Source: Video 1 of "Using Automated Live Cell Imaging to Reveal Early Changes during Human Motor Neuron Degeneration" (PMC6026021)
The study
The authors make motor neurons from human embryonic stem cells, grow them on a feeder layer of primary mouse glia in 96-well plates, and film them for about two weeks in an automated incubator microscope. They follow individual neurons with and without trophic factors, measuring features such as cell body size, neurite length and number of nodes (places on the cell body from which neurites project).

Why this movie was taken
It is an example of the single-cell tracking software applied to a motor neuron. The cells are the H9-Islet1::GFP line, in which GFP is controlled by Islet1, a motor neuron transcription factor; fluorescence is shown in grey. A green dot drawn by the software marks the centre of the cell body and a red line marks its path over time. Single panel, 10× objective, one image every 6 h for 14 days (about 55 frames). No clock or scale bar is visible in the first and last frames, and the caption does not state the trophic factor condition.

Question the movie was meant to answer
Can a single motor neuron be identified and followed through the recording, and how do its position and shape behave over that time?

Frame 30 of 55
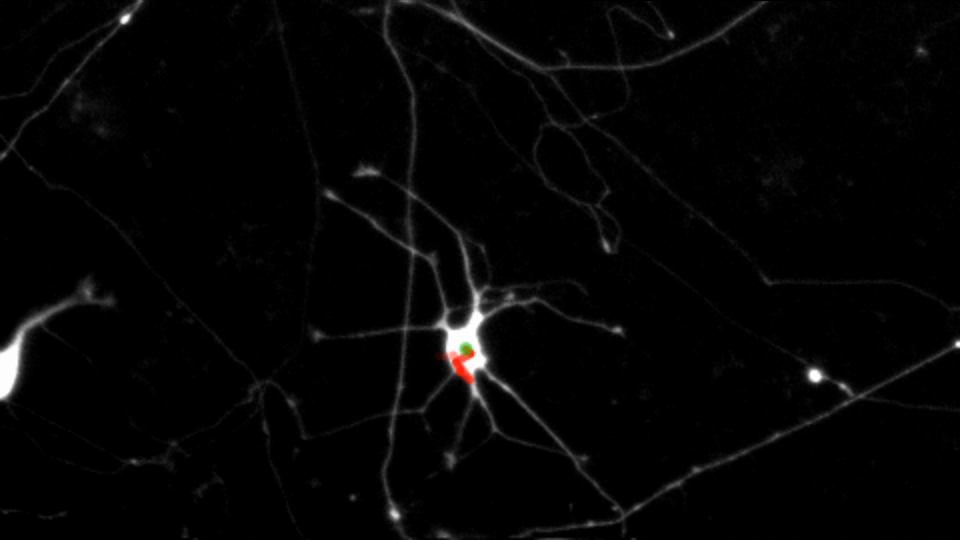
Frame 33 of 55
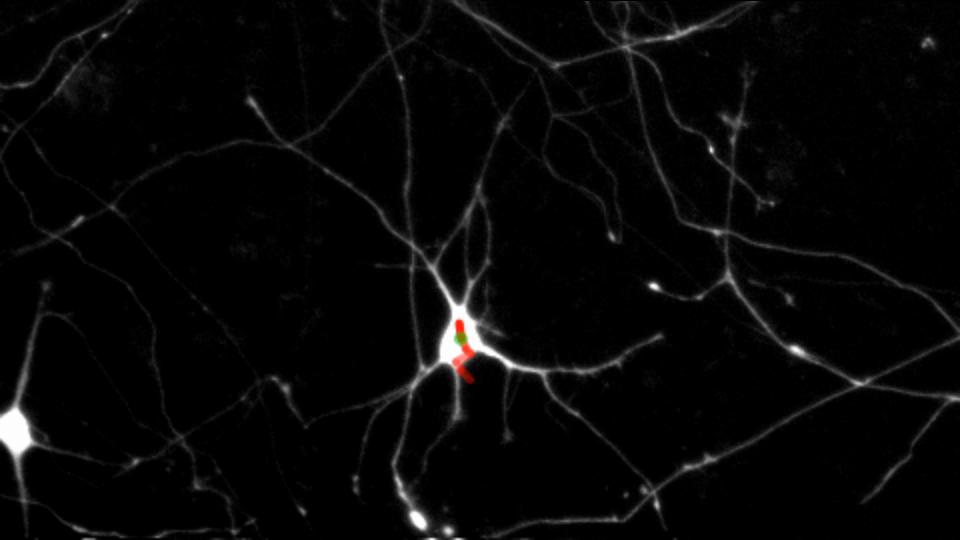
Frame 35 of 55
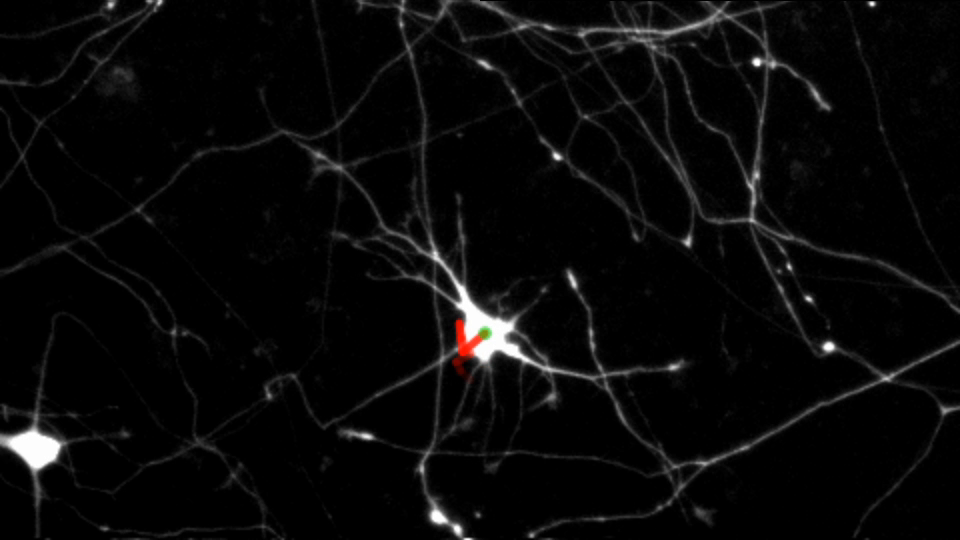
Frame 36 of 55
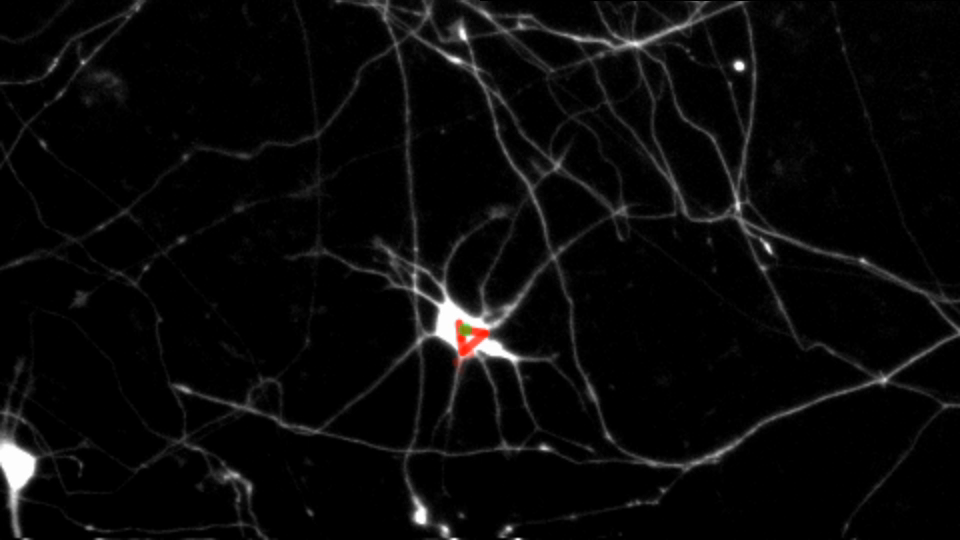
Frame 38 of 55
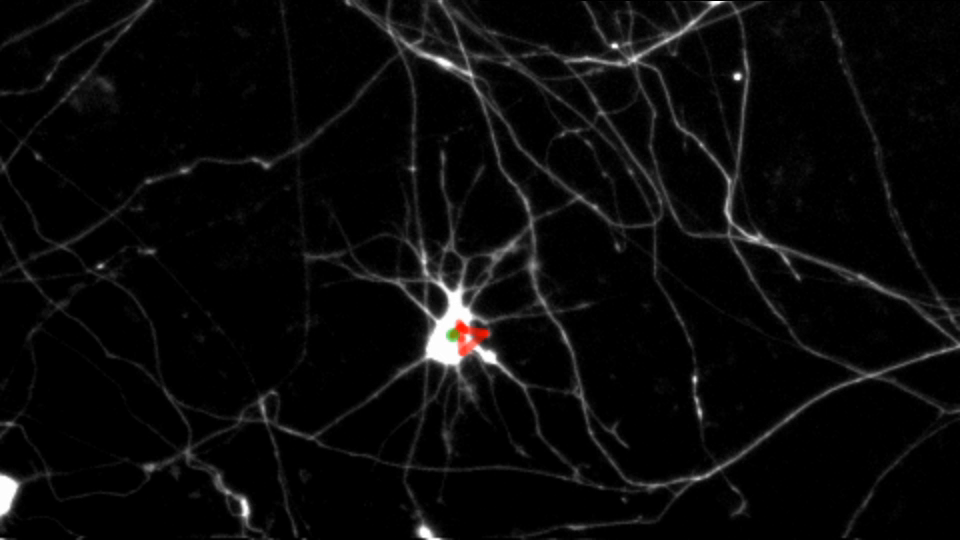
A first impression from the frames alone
The long-lived neurite is straight between soma and kink but crooked beyond it. Seen: the soma-side segment is mostly straight and becomes brighter with time, while the part beyond the V-shaped kink is often wavy or zigzag, most clearly in frames 45-50. The kink barely moves although the soma shifts. Inference: the kink is probably a firm attachment that isolates tension, with a taut inner segment and a slacker outer one. That goes beyond persistence, because it suggests the attachment, rather than the distal target, carries the load. The outer segment may instead belong to another neuron.

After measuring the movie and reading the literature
A neurite hooked sideways stays kinked
In one motor neuron, a straight process was drawn sideways into a V within about a day and stayed bent there for six days; the arm beyond the V is only slightly less straight than the arm next to the cell, most of all while another nerve fibre runs along it.

What is untested comes first. Tension was not measured, cutting and sparse labelling are impossible on an existing movie, and a test for movement of the glial background near the kink was uninformative. The cause of the kink and the load it carries are inference. The main case is one neurite of one cell.

That neurite is straighter between soma and kink than beyond it, but only slightly. Path length over end-to-end distance has medians of 1.005 on the soma side, 1.034 from the kink to the next bend and 1.015 past that bend; the middle piece is less straight in 27 of 28 frames under six analysis settings. The zigzag seen by eye is largely a second sharp corner 52-95 pixels of path further out, past which the neurite is close to straight.

The history is clearer. In frames 24-26 the neurite runs almost straight. From frame 27 to 31, about 24 hours, one point moves sideways until it lies 50 pixels off the line. The soma meanwhile moves the other way, so soma motion alone cannot make the V. Afterwards the soma drifts a net 24 pixels away, while the kink and the second corner shift 12-15 pixels together, near the registration error. A hold at the kink is likely, but what pulls and holds is not visible.

The idea of a taut inner and a slack outer arm is weaker. Before another neurite arrives the outer arm is already less straight in 7 of 8 frames, which favours the first reader, but by about one percent (1.016 against 1.004). A growth cone reaches the kink in frame 35 and its shaft then runs along the outer arm. The arm rises to 1.07-1.22 in frames 36-39, with bends where the fibres join and part, as zippering would give. It stays less straight than the inner arm in 9 of 9 late frames (1.024), so zippering does not account for everything. Brightening is not special to the inner arm: 2.3-fold there, 3.7- and 3.9-fold outside.

Video 2 is the same cell. In Video 3 panel b one other long neurite becomes kinked around frames 45-46 and stays so, seen in tracing overlay only. The asymmetry could not be tested there.

All six figures of the source paper and the passages read show nothing about kinks or tension. Zippering, lateral deflection of tensioned axons and pulling protrusions are described in mouse olfactory axons (PMC5478281). What remains is one well-timed natural example in a human motor neuron.

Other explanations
1. First reader: K1 is a firm attachment isolating tension, inner arm taut, outer slack. For: M>S in 27/28 frames, including 7/8 before the other fibre; soma-K1 distance grows without K1-K2 following frame by frame (rho -0.04). Against: the excess before frame 36 is only about 1%; D past K2 is nearly straight; K1-K2 distance also ends longer (57 to 67 px); K1 moved about 50 px off the line as it formed; straightness does not measure tension. 20% for the full claim; a hold at K1 alone about 75% (inference).
2. Outer part belongs to another neuron. For: parallel fibres beyond K2 and shared M from frame 36. Against: one continuous line soma-K1-K2 in frames 24-34. 8% as sole explanation; likely contributor after 36.
3. Tracing artefact (short M, curved corner ends, compression). For: difference is 1-3%; M and D are equal in 28-35 (M>D 4/8). Against: M>S 27/28 under all six settings; the tracer follows the kink forming from 1.006 to 1.365. 12%.
4. Soma moving against a fixed point makes the V. Against: K1 moves down (registered y 419 to 440) while the soma moves up (378 to 341) in frames 28-31, so soma motion alone cannot. Contributor only.

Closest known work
PMC5478281 (opened in passages; eLife 2017, mouse olfactory axons). Same: axon shafts under tension zipper along each other into angular vertices; straightness measured as end-to-end distance/path length, with one path kept from straightening by an immovable obstacle; a pipette deflects a straight axon into a V balanced by axon tension; thin lateral protrusions attach to and pull neighbours; force dissipation at substrate attachments is raised. Different: no glia, no human motor neurons, no natural kink kept for days. Left as new: the time course of one spontaneous kink held for six days in a human motor neuron on glia. It cites Bray 1979, Shefi 2004 and Anava 2009 on force balance (not opened). PMC4699001 (opening seen only): axon zippering in culture. PMC2975647 (opening seen only): viscosity and adhesion of towed axons.

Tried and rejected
First trace failed on the soma mask, fixed in a check. Kink/soma step and arm-length correlations gave no usable evidence; corner-picking noise is near the step size. Glial-background motion near the kink: first script failed, rerun gave low correlations (0.22-0.69) and inconsistent shifts in control patches, so uninformative. The idea that zippering alone creates the asymmetry was narrowed, because M>S in 7/8 frames before the fibre arrives and 9/9 late. Searches for neurites pulled by glia or growth cones and for tension-blocking adhesions found no closer match. No calibrated scale for the crop, so distances are in pixels.

